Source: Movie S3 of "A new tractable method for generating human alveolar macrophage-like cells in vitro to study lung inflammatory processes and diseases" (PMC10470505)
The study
The authors culture human blood monocytes with lung surfactant (Infasurf) and the cytokines GM-CSF, TGF-β and IL-10, and compare the resulting cells with human alveolar macrophages (HAM) and with untreated monocyte-derived macrophages, including after infection with pathogens.

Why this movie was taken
It is one of four live-imaging movies of different cell types given the same virus; this one shows HAM, freshly obtained by bronchoalveolar lavage from healthy adult donors. The cells were infected with recombinant, replication-competent SARS-CoV-2 carrying mCherry and nanoluciferase reporter genes. Red is the virus-encoded mCherry; grey is the transmitted-light image of the cells. Single field, Cytation 5 imager. The printed clock runs from 0:00:00 to 84:00:02 (h:min:s); the caption says 0/4-84 h post-infection, so whether clock zero is the moment of infection is unsure. The virus dose (MOI 1 or 10) and frame interval are not stated for this movie. Scale bar appears to read 200 µm.

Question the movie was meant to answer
Where is mCherry signal seen among the HAM, and how, if at all, do its amount and distribution change over the recording?

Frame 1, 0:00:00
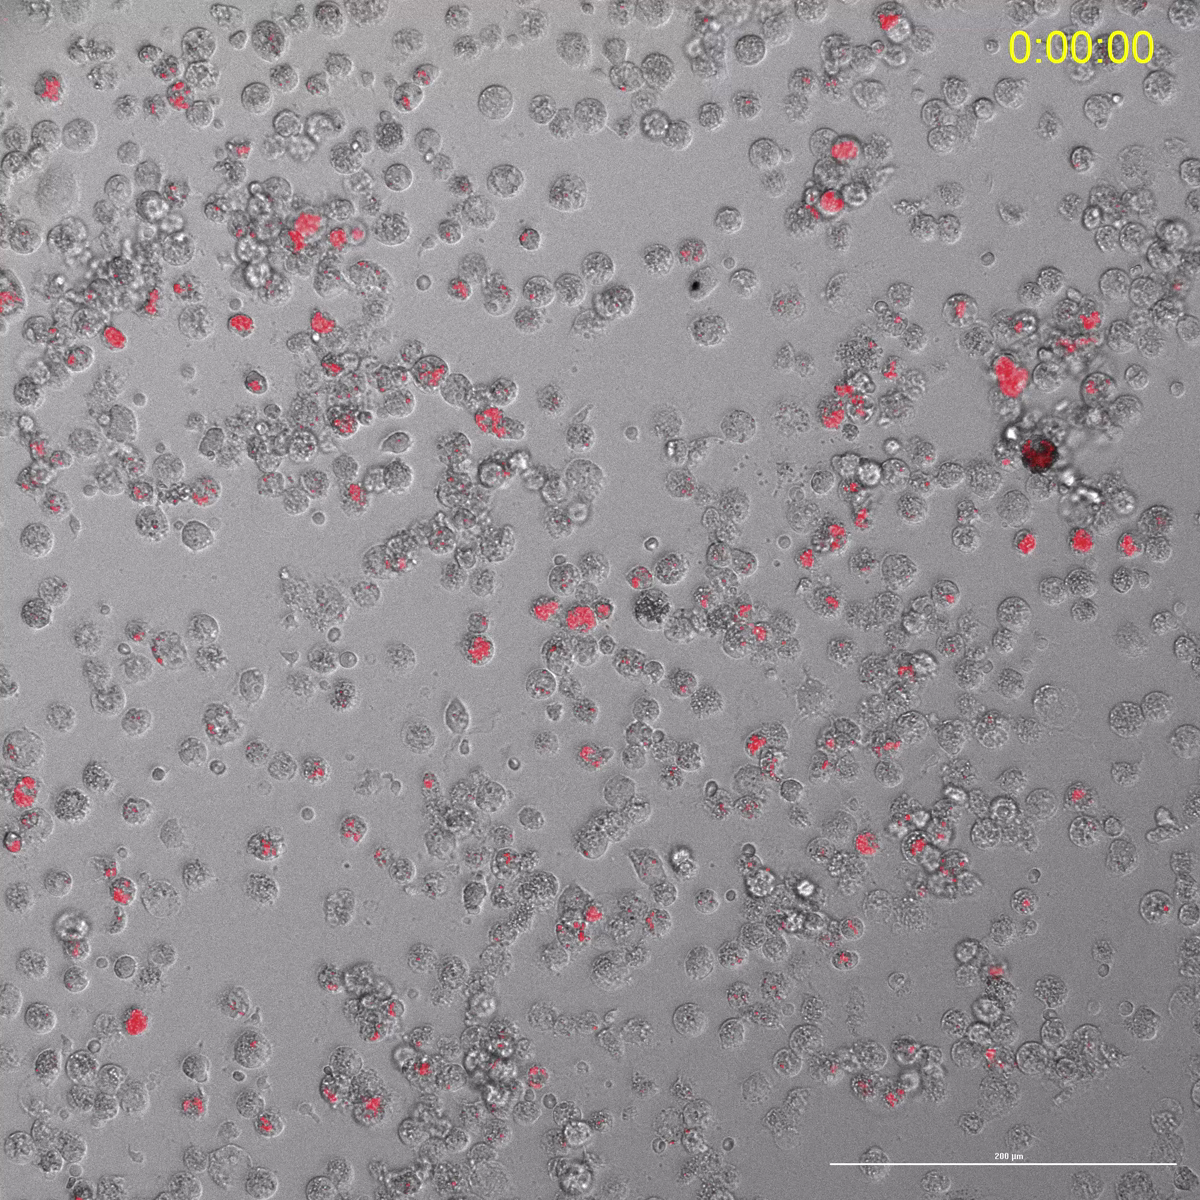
Human alveolar macrophages patrol the air spaces of the lung, engulfing particles, microbes, dying cells and spent surfactant, and digesting them in abundant phagosomes and lysosomes. Here lavaged cells meet SARS-CoV-2 carrying an mCherry gene, so new mCherry should require viral entry and gene expression. The experiment asks whether these cells support that expression, and whether it spreads between cells or fades. In other work, the virus often starts an abortive cycle in macrophages, and isolated human lung macrophages gave no detectable productive infection (PMC11335275).

Most macrophages are round, separate or loosely clumped, and packed with granules and vacuoles; a few are elongated or extend thin processes. One contains a compact black inclusion and two are heavily darkened throughout, probably by inhaled carbon.

Signal in the mCherry channel is already present in a minority of cells, scattered among many that show little or none. It ranges from a few specks to coarse clusters filling much of a cell. This granular pattern suggests vesicles: in the study's Vero E6 recording, expressed mCherry fills whole cells evenly. A few Vero cells are already filled at that recording's clock zero, so infection probably began hours before zero there, and perhaps here too. Lipofuscin or other autofluorescent cargo is one possible source. The monocyte-derived AML cells show similarly extensive clusters at their clock zero without ever having lived in a lung, so inhaled cargo is not needed for this pattern; engulfed reporter protein and early viral expression remain possible.

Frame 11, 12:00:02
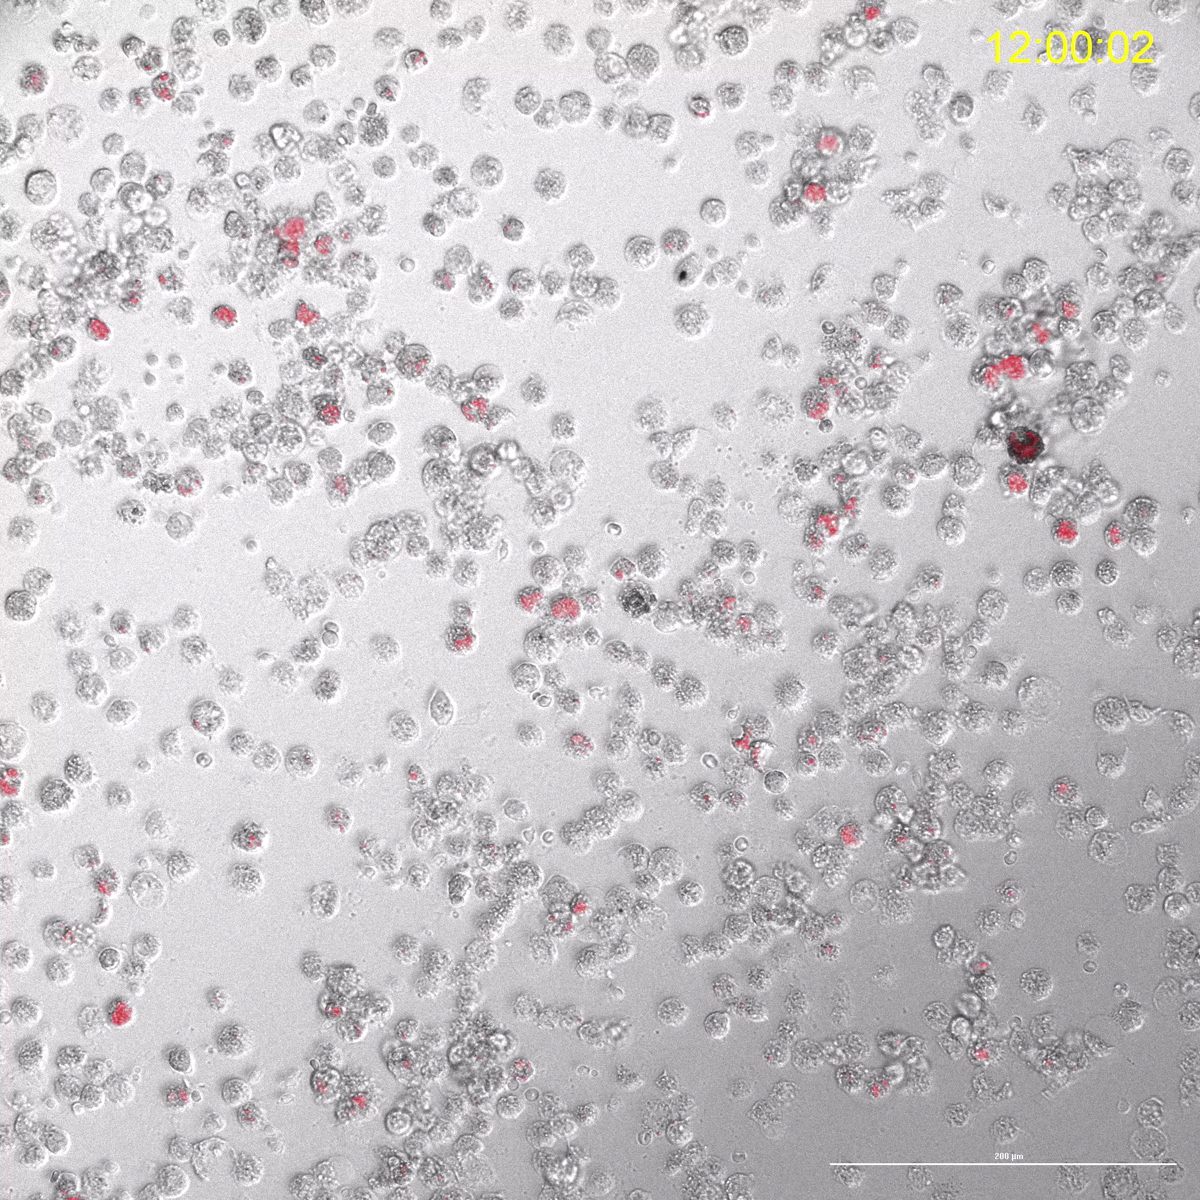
The macrophages show no wave of new viral gene expression over these 12 hours. The mCherry-channel signal stays mostly in the same cells and weakens: many faint specks shrink or disappear, while heavily loaded cells keep coarse clusters. After allowing for the brighter transmitted-light background, cells matched between the two times show about 40% less signal, with dim cells losing most. The brightness jump and a field shift of about 10 µm come at the same step, so changed exposure or focus could account for part of this loss; the rest could be digestion of engulfed reporter or bleaching. Acid quenching is a weak explanation, because mCherry resists it (PMC3931630).

I find no convincing newly bright cells or spread into neighbours. That does not yet exclude expression: this type of double-reporter virus first becomes visible in Vero E6 cells at about 12 hours (PMC9603146), and the study's own Vero recording still has few bright cells at this clock time.

One brightly loaded macrophage, alone at zero, now touches the lower side of the pigmented, signal-bearing cell about 30 µm away, so it has probably crawled there. Most others remain rounded, granular and near their earlier neighbours. Some clumps look tighter, and a few cells become elongated or joined by thin extensions, probably through adhesion and limited crawling. Widespread lysis is not evident.

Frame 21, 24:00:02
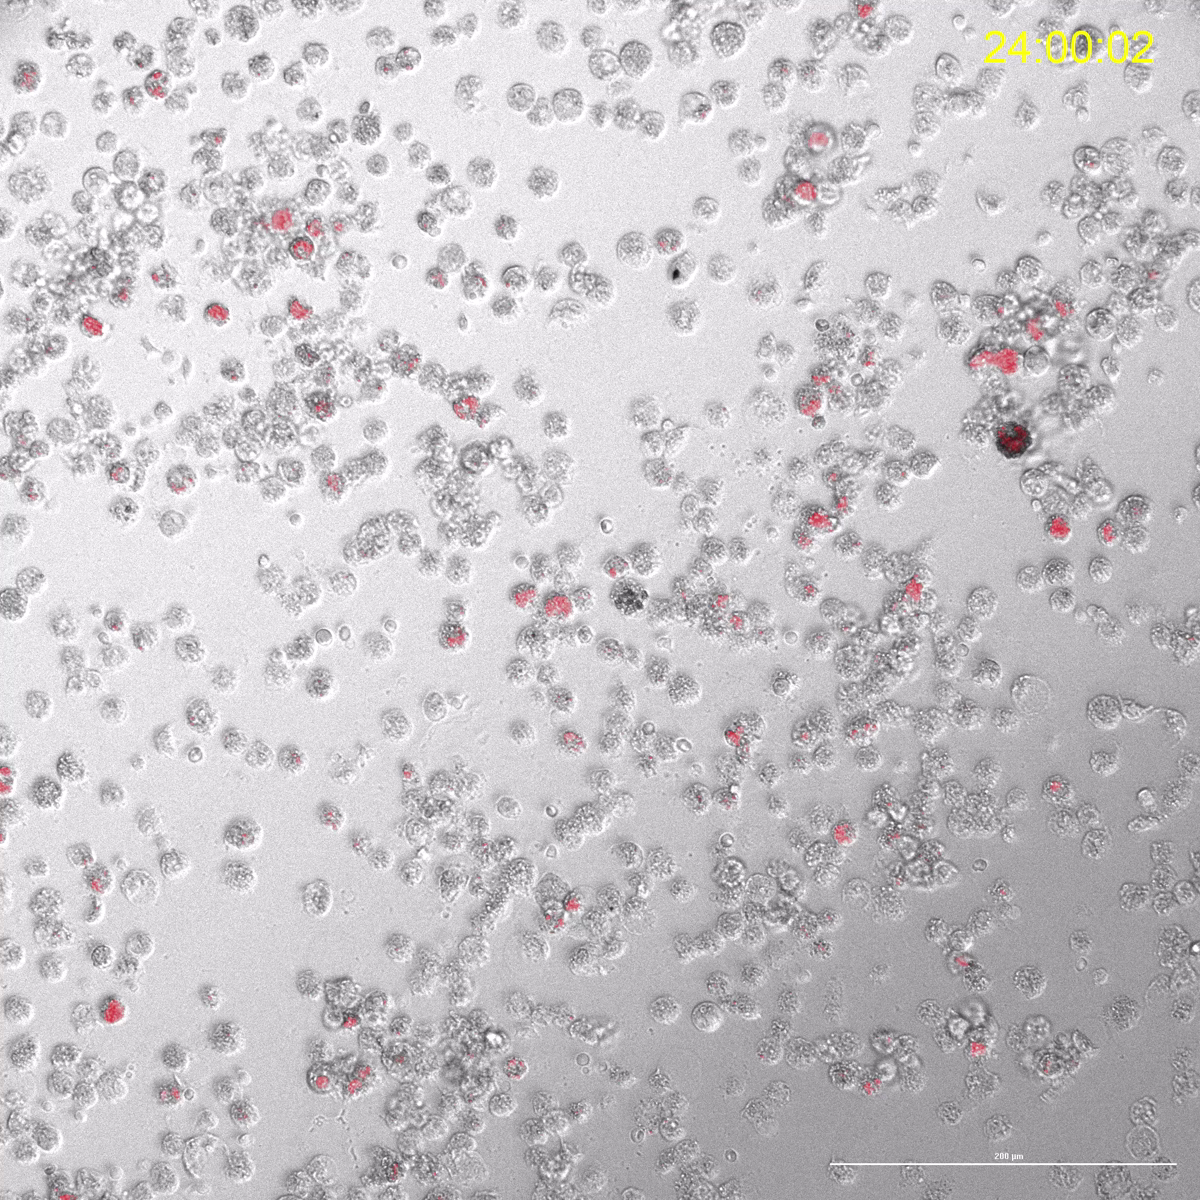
The macrophages still show no spreading viral gene expression: mCherry-channel signal stays in much the same minority of cells and, in cells that can be matched, at unchanged strength, so the earlier fading has stopped. By this clock time, Vero E6 cells in the study's companion recording contain many evenly filled cells, so the lack of a similar rise here argues against efficient expression. Heavily loaded macrophages keep coarse granules, and their close neighbours stay dark. In one clump, the granules ring a clear centre, probably the nucleus or a large vacuole, which fits lysosomal or other vesicular cargo better than free cytosolic mCherry.

The loaded cell has gone from beside the heavily pigmented cell, and a bright cell of similar strength now sits in a clump that lacked one, about 85 µm away. The simplest reading is that this same macrophage crawled there; the path was not recorded, and isolated new expression in the clump remains possible. A single moving cell does not amount to an expanding infection.

The cells remain alive enough to change shape: a few small rounded cells stretch into spindles, and thin branched processes extend from others, suggesting adhesion and cytoskeletal activity. Most macrophages stay rounded and granular, without widespread lysis.

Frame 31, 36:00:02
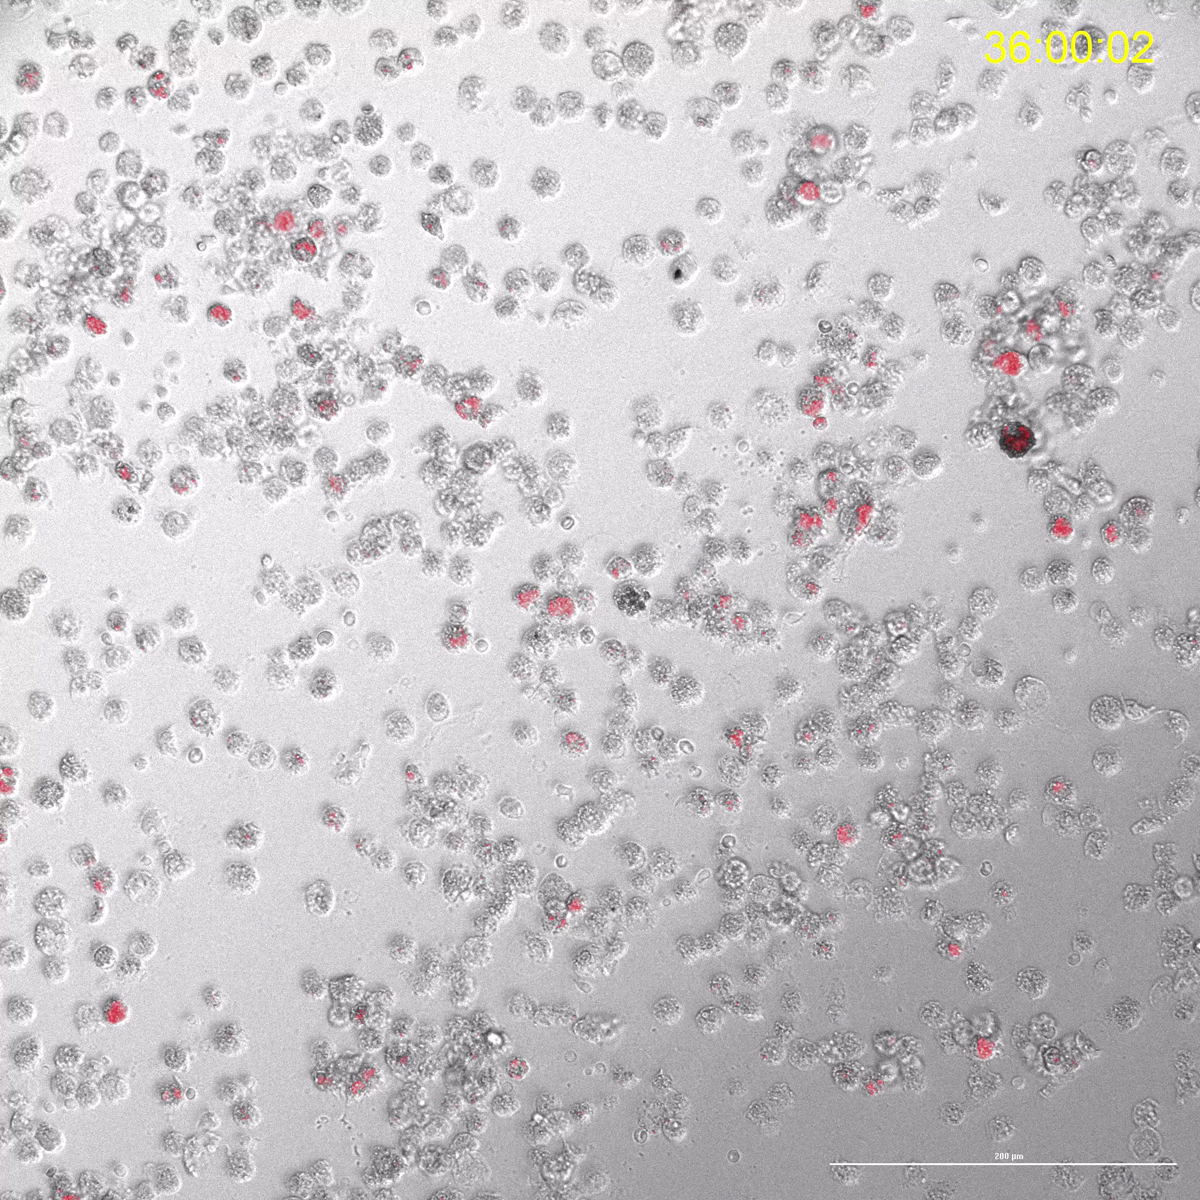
The macrophages still show no expanding viral gene expression; the clearest change is that a loaded cell appears to have moved again. A bright cell has gone from one large clump, and a similarly bright, elongated cell now lies in the neighbouring clump, about 50 µm away. Crawling explains this paired loss and gain better than one cell switching off while another switches on, although the path itself was not recorded. It also strengthens crawling as the explanation for the earlier exchanges.

Just above the darkly pigmented cell, a stretched bright patch has become compact, probably because a spread cell rounded up or a loaded partner moved away. One small round body touching a loaded cell now carries signal, so local transfer, engulfment or weak expression remains possible there.

Elsewhere, the same cells keep coarse granules at similar strength beside dark neighbours. That persistence favours poorly digested vesicular cargo, but does not identify it: lipofuscin lasts, and mCherry can also keep fluorescing in lysosomes (PMC3931630). Widespread lysis remains absent.

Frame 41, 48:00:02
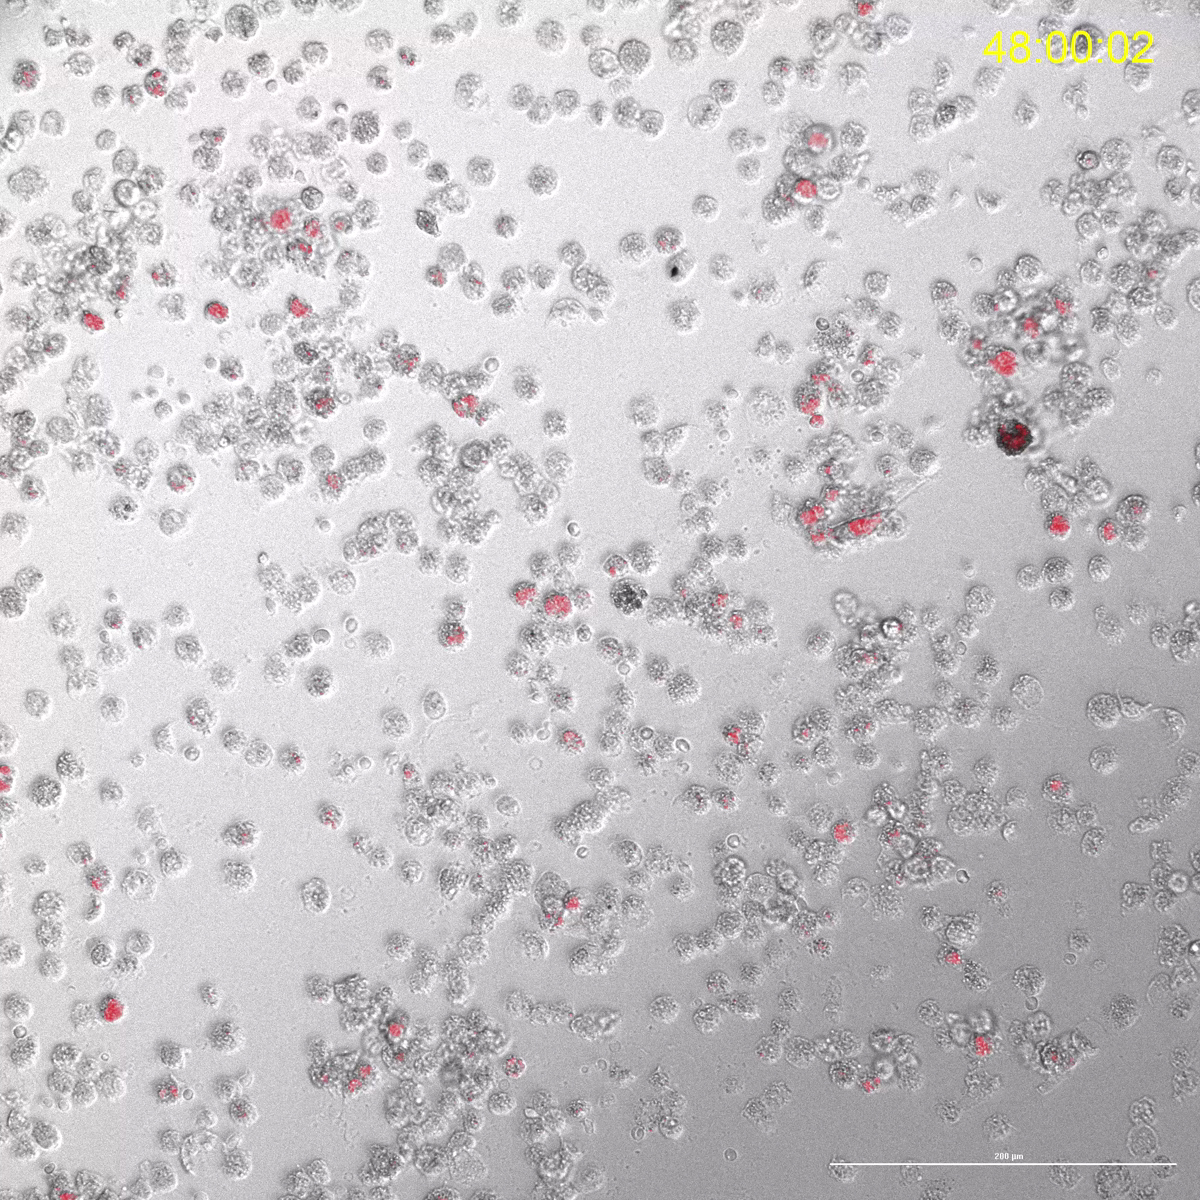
The macrophages are still moving and reshaping, without any spreading viral gene expression by 48 hours. In the clump between the two heavily pigmented cells, the elongated mCherry-channel-positive cell has swung round and now lies along a long, straight, thin process. Its visible signal has risen by roughly 40% while matched cells elsewhere are unchanged; flattening that exposes more granules, uptake of cargo or weak expression could each do this. A branched tail of cells below it has pulled in, and the small signal it carried has gone while one has appeared at the clump's lower edge. Cytoskeletal contraction and crawling probably carried that cargo inward.

Another clump now holds a brighter compact patch where only specks lay nearby. A weakly loaded neighbour may have moved or its granules gathered, but isolated new expression is possible. In a third, small clump, below the one with the elongated cell, faint specks have appeared. Elsewhere, one speckled cell has lost its place, and a smooth, pale rounded body has appeared at a clump's edge, perhaps a swollen, dying cell.

Most loaded cells keep similar coarse granules beside dark neighbours, so persistent vesicular cargo remains the better explanation than productive spread. Most macrophages remain intact.

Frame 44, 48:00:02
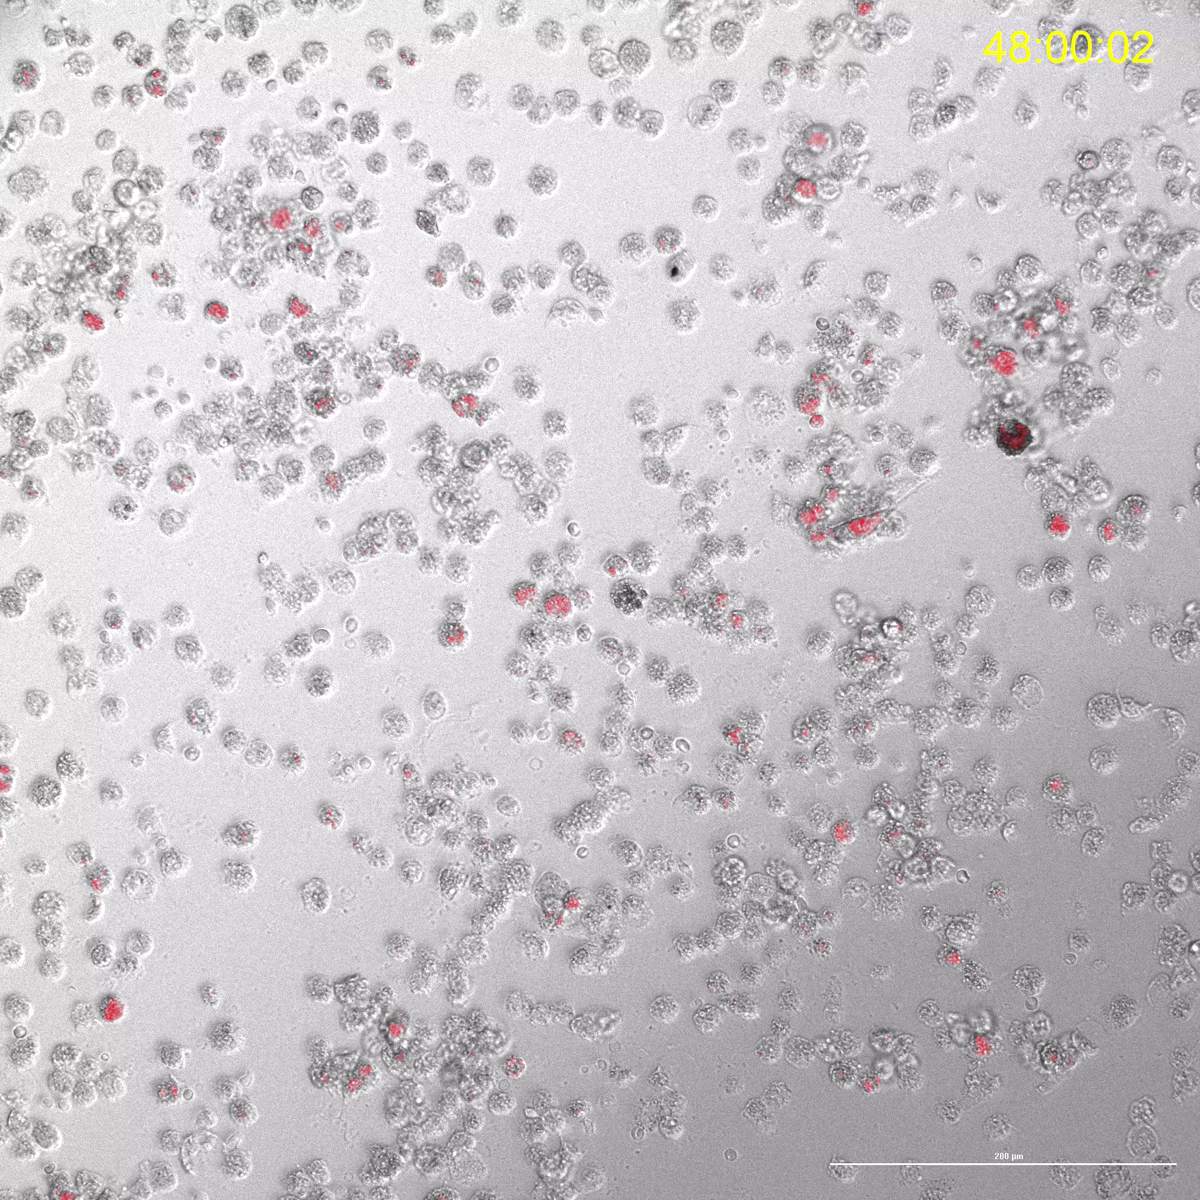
The macrophages show no change here because the printed clock still reads 48:00:02: every cell, thin process and mCherry-channel granule sits exactly where it was, so this is the same time point repeated. Living cells that had been crawling and reshaping would be expected to shift at least slightly over any real interval, so the stillness does not mean that they have stopped moving or died.

It also says nothing new about the virus. The unchanged signal is not further evidence that the cargo persists or that viral expression is failing to spread; that case still rests on the comparisons made up to 48 hours.

